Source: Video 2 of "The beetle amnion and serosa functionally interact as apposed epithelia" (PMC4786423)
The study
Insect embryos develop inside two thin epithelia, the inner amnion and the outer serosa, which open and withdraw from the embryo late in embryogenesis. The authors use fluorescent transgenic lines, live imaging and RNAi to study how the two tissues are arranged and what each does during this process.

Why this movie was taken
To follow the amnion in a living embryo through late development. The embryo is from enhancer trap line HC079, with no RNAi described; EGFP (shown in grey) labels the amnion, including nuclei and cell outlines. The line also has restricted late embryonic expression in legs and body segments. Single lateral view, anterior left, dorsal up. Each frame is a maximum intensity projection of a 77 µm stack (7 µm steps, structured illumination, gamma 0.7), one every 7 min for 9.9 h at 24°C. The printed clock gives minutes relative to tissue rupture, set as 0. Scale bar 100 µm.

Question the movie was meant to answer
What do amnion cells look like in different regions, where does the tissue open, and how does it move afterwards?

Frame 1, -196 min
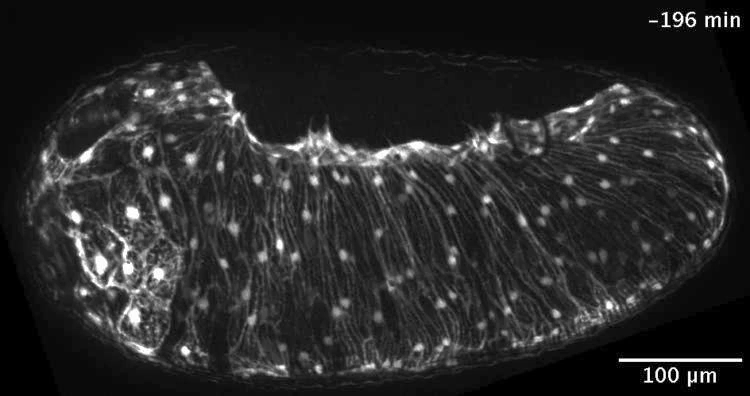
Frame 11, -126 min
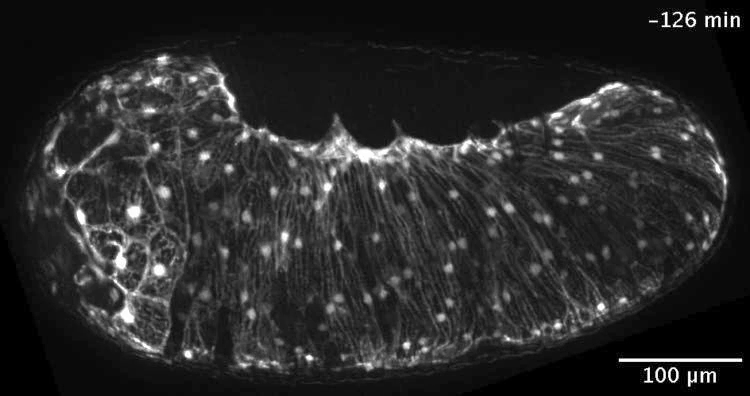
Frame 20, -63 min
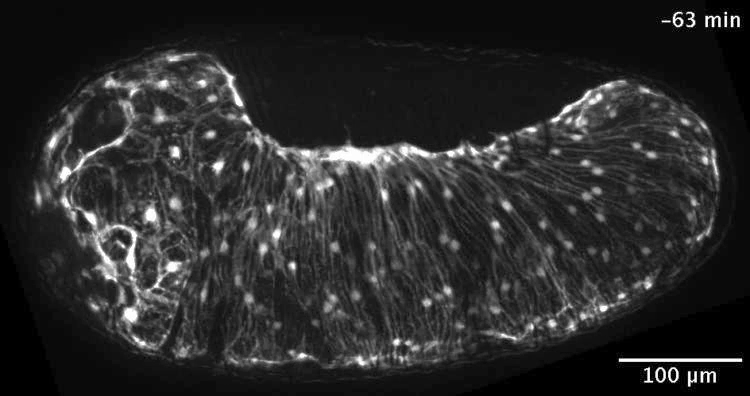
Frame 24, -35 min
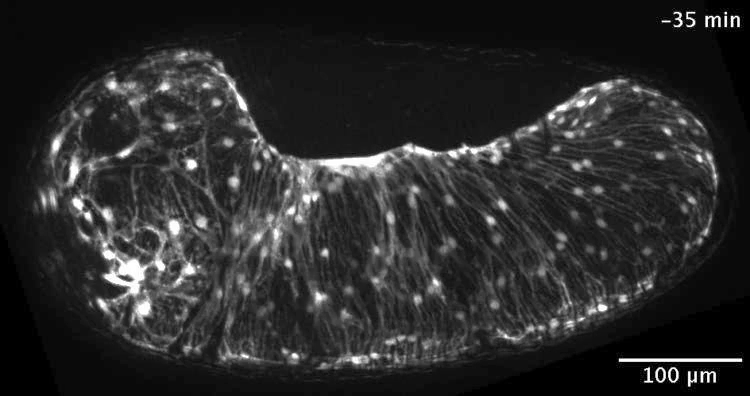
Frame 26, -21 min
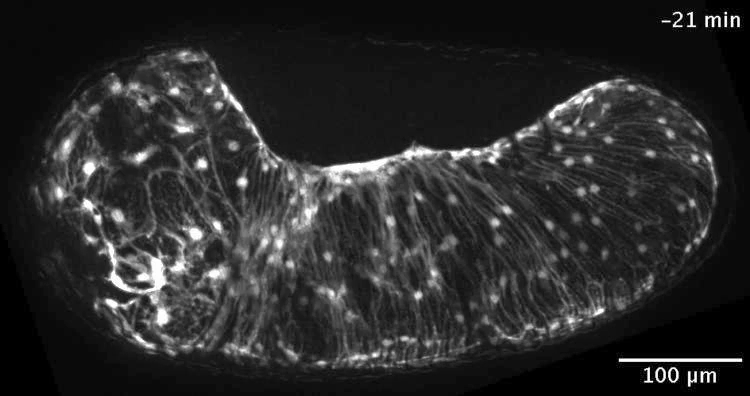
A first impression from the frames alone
The future opening site is a distinct cell territory hours ahead and condenses actively before rupture. Seen: this patch has stronger EGFP, larger bright nuclei and a mesh texture from the first frame. It becomes bright-rimmed compartments, condenses into a focus from about -49 to -35 min, draws out into a curved cord, fragments by -7 min, and the hole forms there. Neighbouring head nuclei are pulled toward the trunk while the dorsal head edge stays nearly still. Inference: a pre-specified group of amnion cells may contract and break the sheet, so that the amnion opens itself and is not torn passively by the serosa.

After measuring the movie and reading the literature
Beetle inner membrane shifts backward before opening
In one beetle embryo, all five tracked nuclei in the patch of inner membrane where a hole later forms moved toward the trunk in the 35 minutes before it opened; whether the patch also contracts is untested, and the patch itself was already described by the authors.

The tests that would settle the mechanism could not be run: this movie has no myosin, membrane, serosa or embryo label, and there is no ablation or serosa-less recording. All motion results come from one embryo.

The beetle amnion is a thin sheet over the embryo that must open before the back can close. The first reader saw a special patch under the head that seemed to condense and break itself open.

The patch is real. Over three hours before opening, 7 cap nuclei have a median area of 76 um2 against 40 um2 in 19 trunk nuclei, and are brighter, though saturated. The sequence is also real: rimmed compartments, a focus at -49 to -35 min, a cord, fragments, then a hole beside the focus.

The motion is more mixed than described. From -49 to -14 min, 5 of 5 tracked cap nuclei move 24-42 um toward the trunk, and backward tracking recovers the same paths. Mid head moves less, dorsal head and neck less again, and the trunk hardly at all. Cap-to-neck spacing falls in 2 of 2 pairs, by 40-50%. Of 6 nuclei around the focus, 3 approach it and 3 recede. That fits a patch being carried and drawn out. Against this, during condensation 3 of 4 spacings inside the cap shorten, and 4 of 5 drop-one hull ratios are below 1; only later does the hull exceed its start, and then 2 of 5 drop-one ratios still do not. The focus also becomes two blobs, so its track is uncertain. Contraction of a few cells is therefore neither shown nor excluded, and tissue turning into the stack or head retraction could contribute.

Repeats are weak. The bright territory appears in 2 of 2 other movies and a pre-opening bright clump in 1 of 2, but a sustained backward shift in 0 of 2. Video 1 shows one abrupt, unsustained head shift; Video 3 shows none in a nine-minute window.

The source paper already reports the headline: a cap of large, round, bright cells, a rupture competence zone where opening consistently begins, with the amnion as initiator. It says rupturing cells show no discernible change in area or brightness, that onset is abrupt, and that the amnion shifts slightly anterior-dorsally over a day. It infers from zen2 RNAi that a contracting serosa can pull amnion and head back. Figures 1, 2, 3 and 6 were not opened as images. Searches found nothing closer.

Verdict: territory known; active condensation untested; what remains is a single-embryo backward shift of the cap before opening.

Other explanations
1. Active contraction of a few patch cells breaks the sheet (first reader). For: growing bright focus; 3 of 4 cap spacings shortened at -49 to -35 min; 4 of 5 drop-one hull ratios below 1 in that window. Against: 3 of 6 neighbours move away from the focus; the hull recovers to 1.17 by -14 min; the paper reports no discernible change in apical area or brightness of rupturing cells. About 30%. Both could act together.
2. Bright medial tissue rotates into the 77 um stack or folds, so the focus is a change of view or overlap in projection. For: bright tissue and nuclei appear at the left margin at -42 to -28 min; linearised cap signal rises from 5099 to 6449 (-49 to -14), with saturation. Against: 5 of 5 nuclei tracked throughout. About 20% as main cause.
3. A small amnion opening exists before the printed 0 min. Darkest pixels in the lens (20-30) match the later hole (20) but mean grey is higher (45-76 against 28). Undecided, compatible with the others.
4. Embryonic head retraction carries the amnion. Not excluded; the embryo is unlabelled before rupture.
5. Whole-embryo drift: rejected, trunk -2 um (9 tracks) while cap +31 um.

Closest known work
Nearest, opened: PMC4786423 (source). Same: cap, site, amnion as initiator. Differs: calls the onset abrupt and reports a slight anterior-dorsal tissue shift. Left as new: only the 24-42 um backward displacement of 5 of 5 cap nuclei with neck shortening in -49 to -14 min, in one embryo. PMC3828757 (passages read): rupture of the serosa under the head; no amnion cap in the passages returned. PMC11274815 (passages read) and PMC9574642 (passages read): no pre-rupture amnion shift in the passages returned. PMC9574626: no match for 'rupture'. PMC4117572 and PMC12705995: search listings only, not opened.

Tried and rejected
First nucleus detection picked up mesh texture in the cap; replaced by a shape-filtered measure. Dense optical flow gave no output and was not used. Integrated cap-box signal is limited by saturation and gamma. Video 1 phase correlation gave one head jump of 8.3 px posterior and 6.8 px dorsal between frames 213 and 214, but nearest-neighbour tracks there (4 ventral-head nuclei) spread from -2 to +7 px, and were followed by forward movement (median -7.5 px), so it speaks against a steady shift as much as for one. Video 3 correlation is near zero before rupture, but fixed overlay marks bias it to zero. Whole-embryo drift rejected. My first version said contraction of the patch was not supported; the -49 to -35 min spacings narrow that to not shown and not excluded.

